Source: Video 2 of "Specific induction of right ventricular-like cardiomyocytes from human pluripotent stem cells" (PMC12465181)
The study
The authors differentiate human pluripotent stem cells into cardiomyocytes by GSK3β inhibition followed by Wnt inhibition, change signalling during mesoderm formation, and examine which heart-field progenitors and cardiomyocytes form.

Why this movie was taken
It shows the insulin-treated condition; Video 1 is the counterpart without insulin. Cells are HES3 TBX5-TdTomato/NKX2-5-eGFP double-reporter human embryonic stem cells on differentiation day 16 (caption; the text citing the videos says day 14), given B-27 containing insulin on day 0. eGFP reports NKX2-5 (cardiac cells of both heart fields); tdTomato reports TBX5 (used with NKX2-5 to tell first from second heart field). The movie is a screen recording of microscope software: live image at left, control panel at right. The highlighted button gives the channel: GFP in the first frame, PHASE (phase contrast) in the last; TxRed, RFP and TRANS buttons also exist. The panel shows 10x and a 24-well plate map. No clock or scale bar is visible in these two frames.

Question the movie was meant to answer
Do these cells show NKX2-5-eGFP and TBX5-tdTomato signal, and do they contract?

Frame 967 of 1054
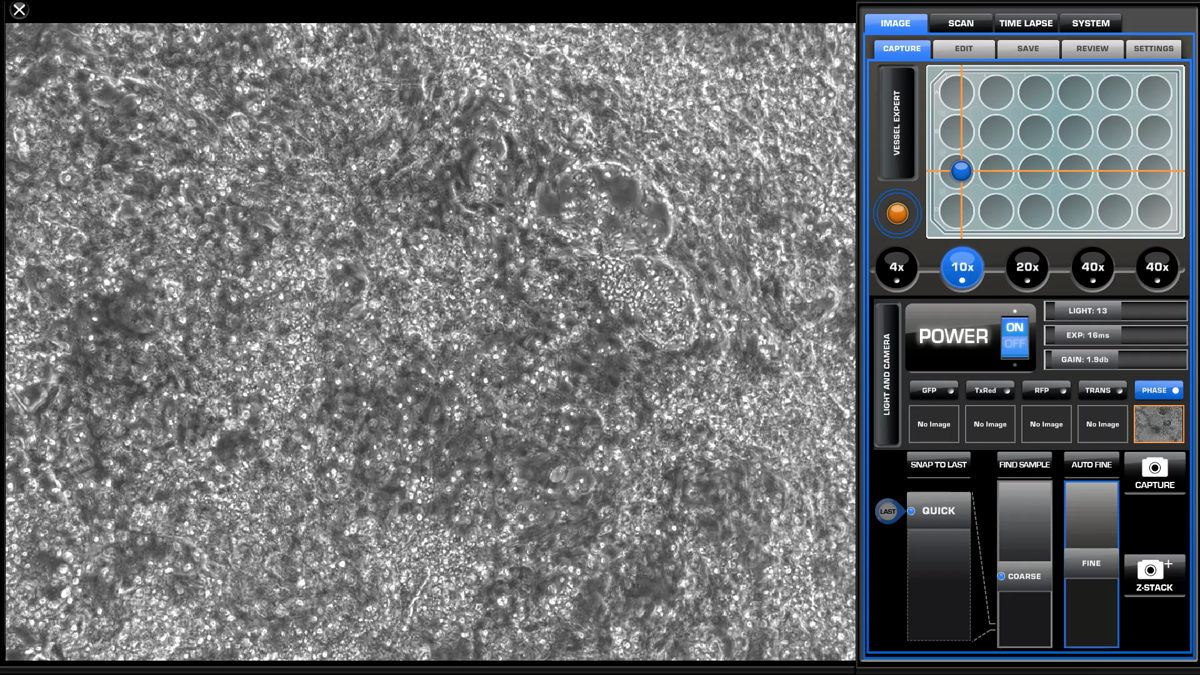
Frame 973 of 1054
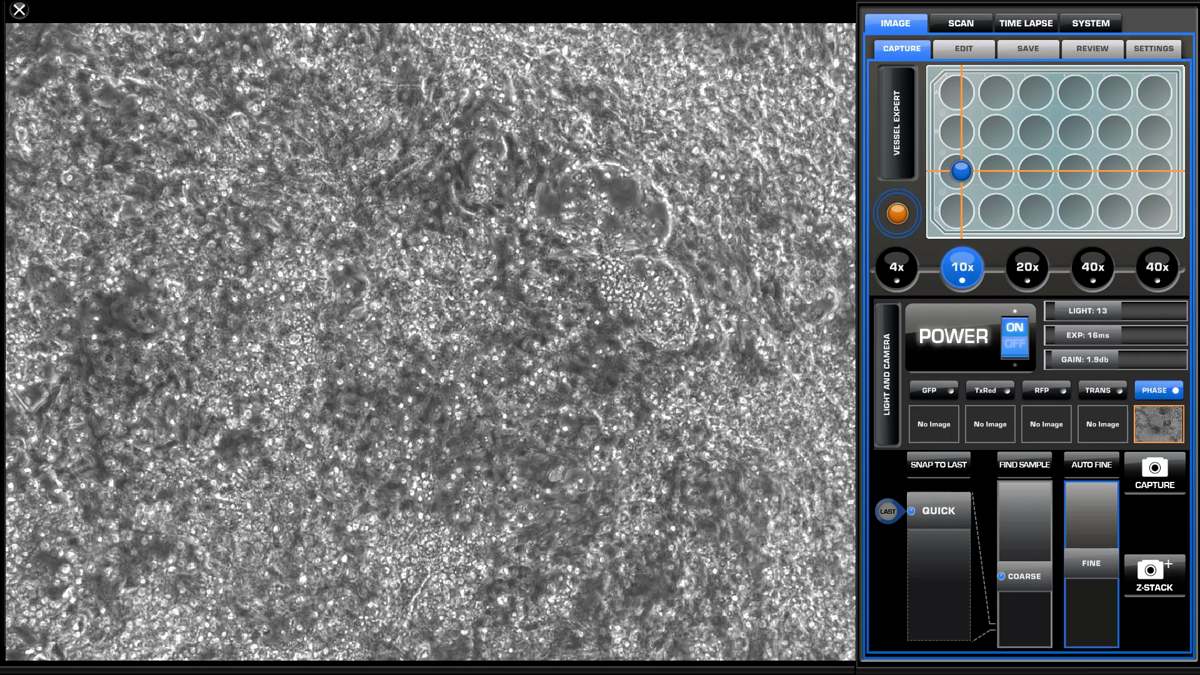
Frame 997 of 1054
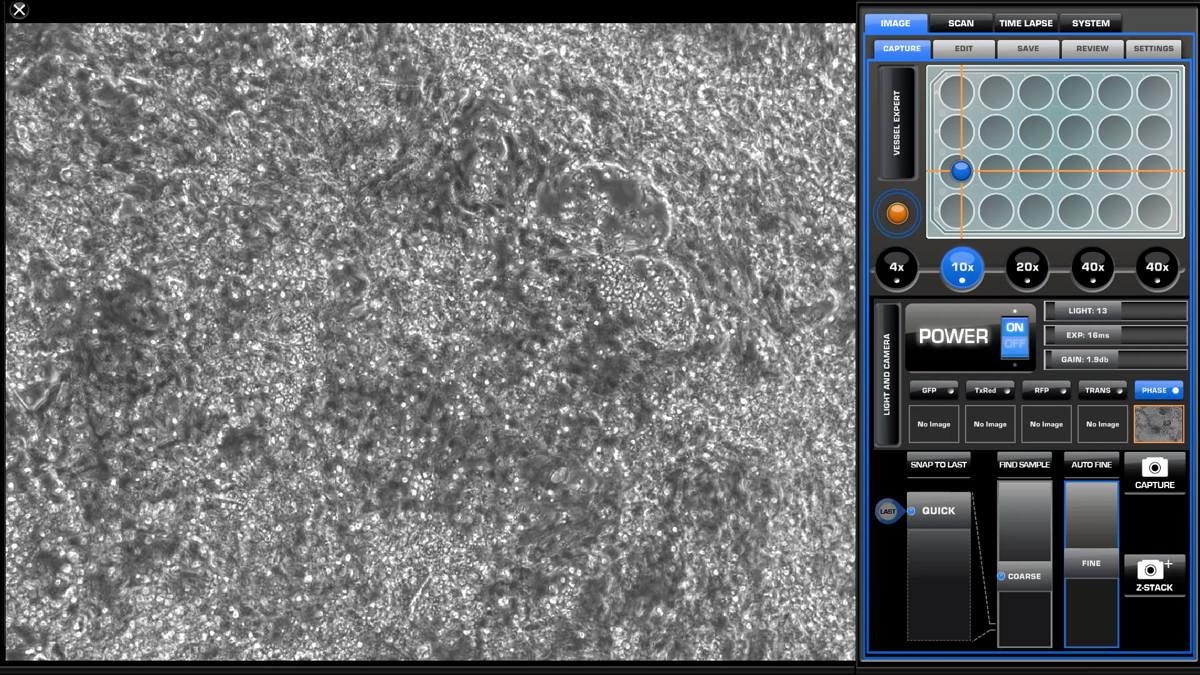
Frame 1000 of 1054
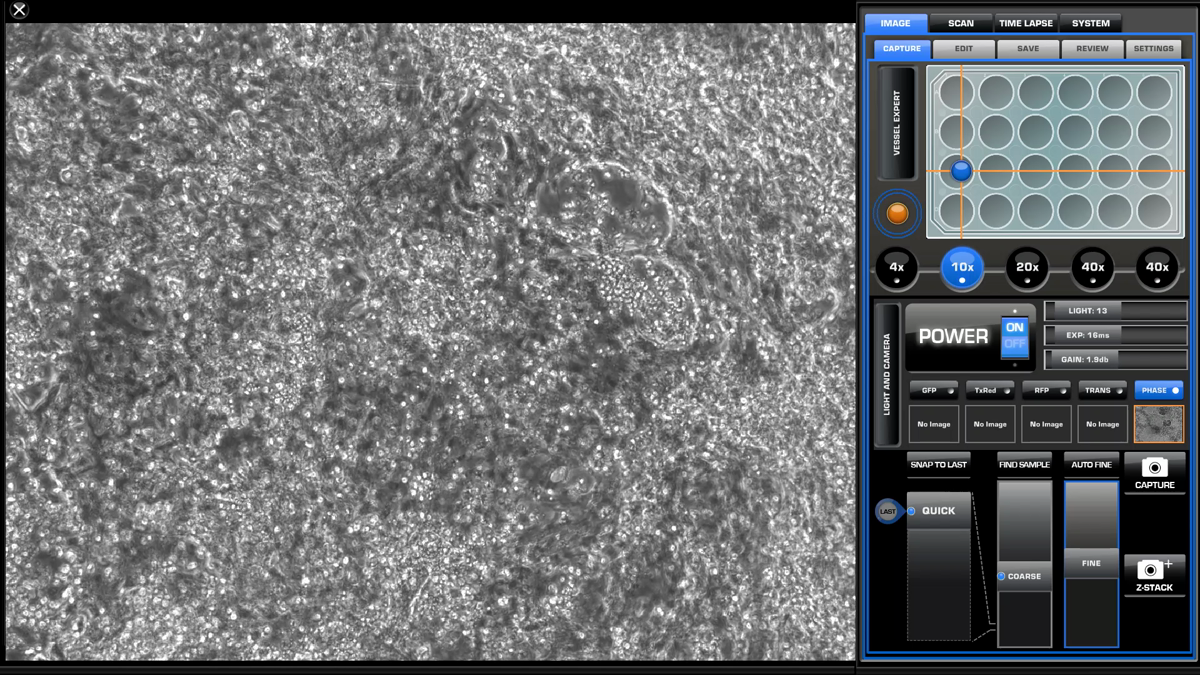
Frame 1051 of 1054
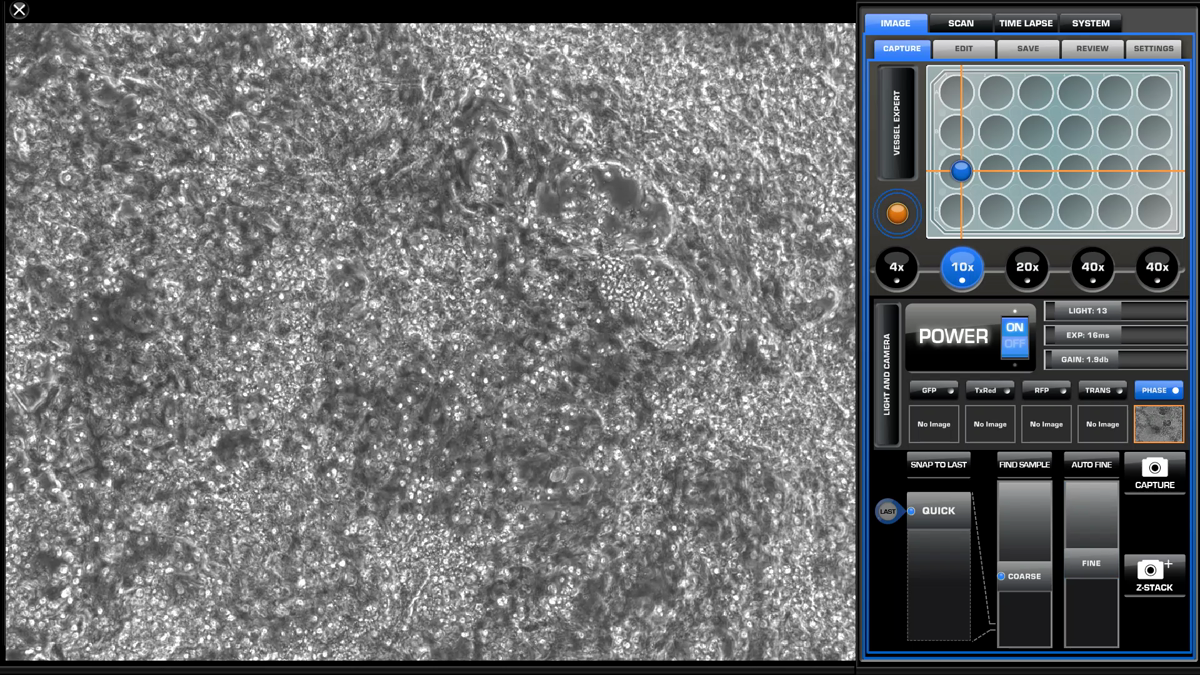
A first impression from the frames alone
One flank pulls, eases and pulls again while the opposite side stays shortened. In phase contrast the flank moves inward at onset (by frame 973), lets go almost to rest, then is drawn in again late (by about 997-1000). Meanwhile the far side keeps deepening to about one rounded cell's width. The eGFP contraction (about frames 75-111) shows a similar order, so a chance distortion is unlikely. Three mechanisms fit. The flank may fire a second time late in a prolonged action potential, like an early afterdepolarisation, which slow rates are known to favour. A second beat may arrive through a slow or re-entrant path. Or a stronger island may stretch a weaker one, which then shortens. The two pulls are about 25 frames apart, the same order as the insulin-free culture's beat interval of about 34 frames, so a short burst followed by a long pause is also possible. The mechanism is inference.

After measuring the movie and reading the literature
Heart-cell sheet shortens, is stretched, shortens again
In both fully recorded beats of one insulin-treated heart-cell sheet, the right side moves in, swings back and moves in again, most likely because tissue that shortens first is stretched by later-shortening neighbours and recoils as they relax, although no calcium or voltage signal was available to prove it.

The first reader saw the flank beyond the cobbled cells pull in, ease, and pull in again while the far side stayed shortened. That is real, in 2 of 2 fully recorded beats of one field. In the phase beat the right flank moves 2.3 px in at frame 973, passes rest to 0.8 px outward by 987, and is 2.5 px in again at 999. The left side makes one excursion of about 8-9 px. The eGFP beat repeats the field (r=0.93-0.98) and the tail of a third beat matches (r=0.99). Resting frames give no false double shortening, and a different window and reference give the same course.

The cause is untested: there is no calcium or voltage signal. Local strain narrows it. In the phase beat the flank mostly shortens once (6 of 7 blocks), so much of its two-part travel looks passive; eGFP is less clean (4 of 6). The tissue that shortens twice lies mainly in the centre and the strip beside it: 22 of 97 shortening blocks in phase and 17 of 66 in eGFP, including about half of the centre blocks. The centre contracts first. While the lower-left and upper-right deepen, the centre gives back about a third of its shortening and the strip goes past rest. As those two regions relax, the centre shortens again, then everything lets go.

I read this as a tug-of-war between regions contracting once each with staggered timing, at about 75%. A simple sheet model produces the pattern from staggered single pulses in 208 of 300 parameter sets and never from equally timed ones, but also from a centre firing twice in 94 of 300, so the model does not decide. Beat-to-beat sameness and timing with neighbours' relaxation favour recoil. The upper-left, which stays shortened to the end, shows that the surroundings do not release as one, and the centre could in principle be pulling rather than recoiling.

The insulin-free movie lacks double shortening in 2 of 2 beats, but shows reversing motion instead. One field each says nothing about insulin; Videos 3 and 4 are too coarse.

The source paper uses this movie for reporter signal; the passages and figures opened do not describe regional motion. Multiphasic contraction of stem-cell cardiomyocyte monolayers on rigid dishes, with identical action potentials, is published (PMC9299844), and rebound stretch is known in dyssynchronous ventricles (PMC10716988). What remains new is a strain-resolved example: modest, and of a known kind.

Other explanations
1. Late refiring (early afterdepolarisation) in the centre or strip: about 13%. For: slow beating, long contraction; the model allows it (94 of 300); some flank blocks are two-phased in eGFP. Against: it would have to recur at nearly the same time (26 frames in phase, about 28-30 in eGFP) with the same field in 2 of 2 beats, in step with neighbours' relaxation.
2. Second beat by slow or re-entrant path, or a short burst: about 5%. Against: the lower-left and upper-right show only relaxation then. The match to Video 1's roughly 34-frame beat interval compares two different cultures.
3. Artefact (autofocus, repeated frames, matching error): about 2%. The focus panel is highlighted in the phase beat, but eGFP repeats the field; another window and reference agree.
4. Pull from tissue outside the right edge: likely contributes (flank overshoots outward); a variant of the main explanation, not measurable. The remaining 5% is other or mixed causes.

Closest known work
Nearest, opened: PMC9299844. hiPSC-cardiomyocyte monolayers on rigid plastic or glass show one, two or more contraction peaks in neighbouring squares, constant from beat to beat, despite identical action potentials; lost on detachment or soft gel; its model has stronger cells shorten while weaker ones stretch. Same: multiphasic regional motion with a mechanical origin. What is left as new: strain that separates stretched from shortening tissue, staggered regional timing, and an insulin-treated hESC sheet.
PMC7511828, opened: motion vectors in hiPSC-cardiomyocyte sheets; central region suggested to be passively stretched; no second shortening in the passages read.
PMC10716988, opened: early shortening then systolic rebound stretch of the earlier-activated ventricular wall, with a two-compartment model.
PMC8875371, abstract only: left bundle branch block strain patterns in a model.
Three further searches found no such strain map in right-ventricle-like cultures.

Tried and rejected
- Phase-only artefact: eGFP repeats the field; another window and an after-beat reference agree.
- Whole flank firing twice: not supported in phase (6 of 7 blocks single-phased), weaker in eGFP (4 of 6).
- Second propagating beat: lower-left and upper-right only relax.
- Model as a discriminating test: failed to discriminate; only equal single pulses are ruled out, within that model (0 of 300). The earlier three-coupling run showed sufficiency only.
- Insulin effect: absent in Video 1 (0 of 2 beats), but one field, faster beats and weaker shortening.
- Videos 3 and 4: too coarse.
- Time in seconds and true beat interval: not measured; no clock, and the dim red segment could hide a beat.

